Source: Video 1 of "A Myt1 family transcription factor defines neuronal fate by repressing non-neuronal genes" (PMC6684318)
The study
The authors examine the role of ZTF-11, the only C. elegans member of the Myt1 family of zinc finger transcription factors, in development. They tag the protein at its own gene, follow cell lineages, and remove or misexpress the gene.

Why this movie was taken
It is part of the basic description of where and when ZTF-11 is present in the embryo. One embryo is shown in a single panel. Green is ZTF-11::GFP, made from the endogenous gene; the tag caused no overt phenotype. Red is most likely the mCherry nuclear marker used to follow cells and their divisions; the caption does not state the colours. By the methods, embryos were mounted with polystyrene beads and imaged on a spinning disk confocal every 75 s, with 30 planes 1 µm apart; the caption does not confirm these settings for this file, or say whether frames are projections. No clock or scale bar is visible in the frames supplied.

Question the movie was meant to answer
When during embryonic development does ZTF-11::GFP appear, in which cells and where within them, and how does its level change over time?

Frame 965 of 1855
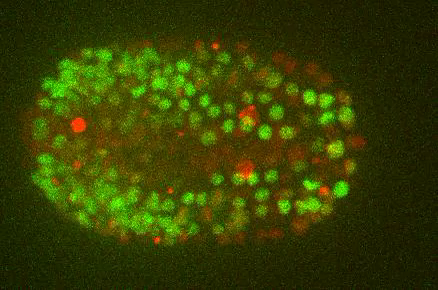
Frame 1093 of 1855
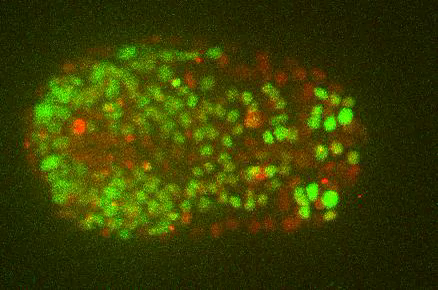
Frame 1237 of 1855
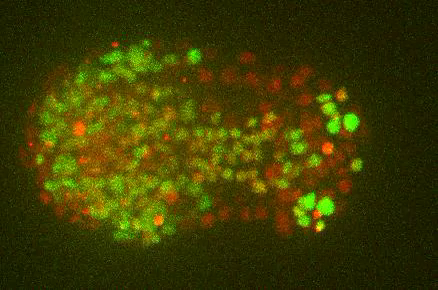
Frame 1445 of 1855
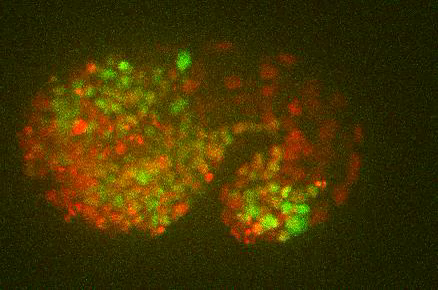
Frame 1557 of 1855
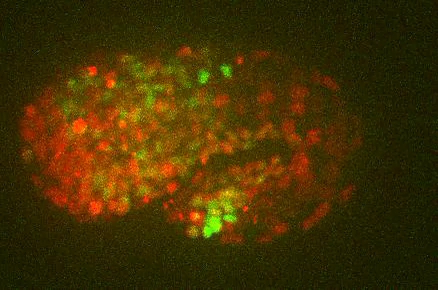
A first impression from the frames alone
Mirror-placed large tail precursors divide far out of step while both keep high ZTF-11. Each posterior cluster holds one outstandingly large, bright nucleus from about 1006 to 1237, and the two look like left-right counterparts. Around 1270 the cluster that lies on the later notch side shows a dispersed GFP cloud, while the opposite nucleus stays round and bright through 1323 and 1376. A large tail nucleus then divides only near 1445-1473. If the two are homologs, they divide roughly 190 frames apart (about 55 min if 75 s per image applies), whereas most bilateral pairs in this embryo divide at nearly the same time. Known lineages include tail precursor pairs with left-right different fates, such as the rectal cells U and F from ABpl against B and the neuron DVA from ABpr. The offset could mean that ZTF-11 persists in a left-right asymmetric rectal/neuronal group, possibly one linked to later epithelial-to-neuron conversions. The identities are a guess.

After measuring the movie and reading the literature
Two large tail nuclei divide an hour apart
In the one worm embryo filmed, two large, similar-looking nuclei on opposite sides of the future tail divide about 56 minutes apart if images are 75 seconds apart, but whether they are a true left-right pair or two different kinds of cell was not tested.

What cannot be tested comes first. Whether the two nuclei are left-right homologs needs lineage tracing through depth, and this is one 2-D movie of one embryo. Identity and cause are therefore untested.

The observation itself holds, for 1 pair in 1 embryo. From about frame 1060 each posterior cluster of ZTF-11-positive cells has one outstandingly large, bright nucleus, on opposite sides of the future tail. The lower one enters mitosis at 1253: its GFP spills out, the signal halves, and two daughters form by about 1280. The upper one stays round and bright through that period, is followed through tail bending, and does the same at 1445, separating near 1469. The gap is 192 frames, about 56 minutes if the 75 s interval applies. Head brightness does not jump at either time.

The offset begins a generation earlier: the lower nucleus is born at about frame 940, the upper at about 1030. The one neighbouring mirror-placed pair I followed appears together and divides 7-8 minutes apart, so 1 of 2 pairs is out of step. Published left and right times for HSN/PHB and ALN/PLM neuroblast divisions are equal, and the source lineage places several neuroblast families on each side. I therefore favour two different cell types, at about 60%.

Three results go against that reading. The nuclei are near-mirror in position. Both arise from a dim mother along with a small dim sister. And no large counterpart was seen dividing opposite either one, 0 of 2. True homologs out of step remain at about 30%. The daughters look different (bright and dim below, two bright above), but this was judged by eye and depth could explain it.

The proposed rectal link has no support: the mothers of U, F, B and DVA have one further division in the source lineage and B, F, U and Y are post-mitotic in hermaphrodites, while these nuclei are born late and divide again. "Both keep high ZTF-11" means only that both saturate the display.

The source paper shows the clusters in Figure 1B but traces lineage only to about 350 cells and does not mention these divisions. The nearest known paper is PMC5905977; what is left as new is an unexplained gap between two unnamed nuclei, probably ordinary.

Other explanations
1. True homologs far out of step, about 30%. For: mirror position, size, matching birth pattern, 0 of 2 counterpart divisions seen. Against: the 1 neighbouring pair is nearly synchronous, published left/right times of two tail divisions are equal, daughters look different (by eye). Untested: lineage identity. An abnormal or variable individual embryo is also possible, with n=1.

2. Rectal/neuronal pair U+F versus B+DVA (the reader's guess), about 4%. Against: ABplppppap and ABprppppap each carry only two terminal fates, one more division, in the source lineage file; B, F, U and Y are post-mitotic in hermaphrodites. The tracked nuclei are born late and each divides again. This argument uses timing, not a marker.

3. The left-only C-lineage neuroblast Caapa as one of the two, about 3%. For: a real one-sided neuroblast. Against: it is present and undivided early in the lineage file, whereas both nuclei are born late.

4. Tracking error, focus change or splice, about 3%. For: the automatic tracker did fail in the lower cluster. Against: montages at 4-8 frame spacing, only regular repeats, steady head GFP.

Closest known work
Nearest: PMC5905977 (opened), a table of neuroblast divisions that make a dying cell. HSN/PHB and ALN/PLM have equal left and right times; other pairs differ modestly (SMBD 420/425, CEPso 385/410). Same: late paired tail neuroblasts. Differs: times the birth of the dying sister, not the later division, and has no ZTF-11. What is left as new is only the 192-frame gap between two unnamed ZTF-11-positive tail nuclei in one embryo.

PMC10911278 (opened): the left-only DVC neuroblast Caapa and its regulated division time. Same kind: side-specific tail neuroblast. Differs: C lineage, earlier birth.

PMC4501849 (opened at passages): division asynchrony between sisters, not homologs.

PMC12138532 (opened): B, F, U and Y post-mitotic.

PMC6684264 (opened): commentary on the source; nothing on this.

PMC7721714 (opened at keywords): nothing relevant found.

Sulston's original lineage, which would give the expected times, was not opened.

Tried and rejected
Automatic nearest-peak tracking jumped to neighbours in the lower cluster, showing no clean mitosis there; replaced by montages and hand-placed apertures. Rejected: that the late division is in a daughter of the lower nucleus; that the upper cluster's bright nuclei also held a division near 1253 (none seen); focus jump; splice (only regular repeats). Comparison of ZTF-11 levels dropped because green is saturated.

Not run: lineage tracing, depth, markers and repeat embryos (impossible here); quantification of daughter brightness, and an automated scan for all tail mitoses (possible in principle, not done). The rest of the claim does not rely on the daughter difference.

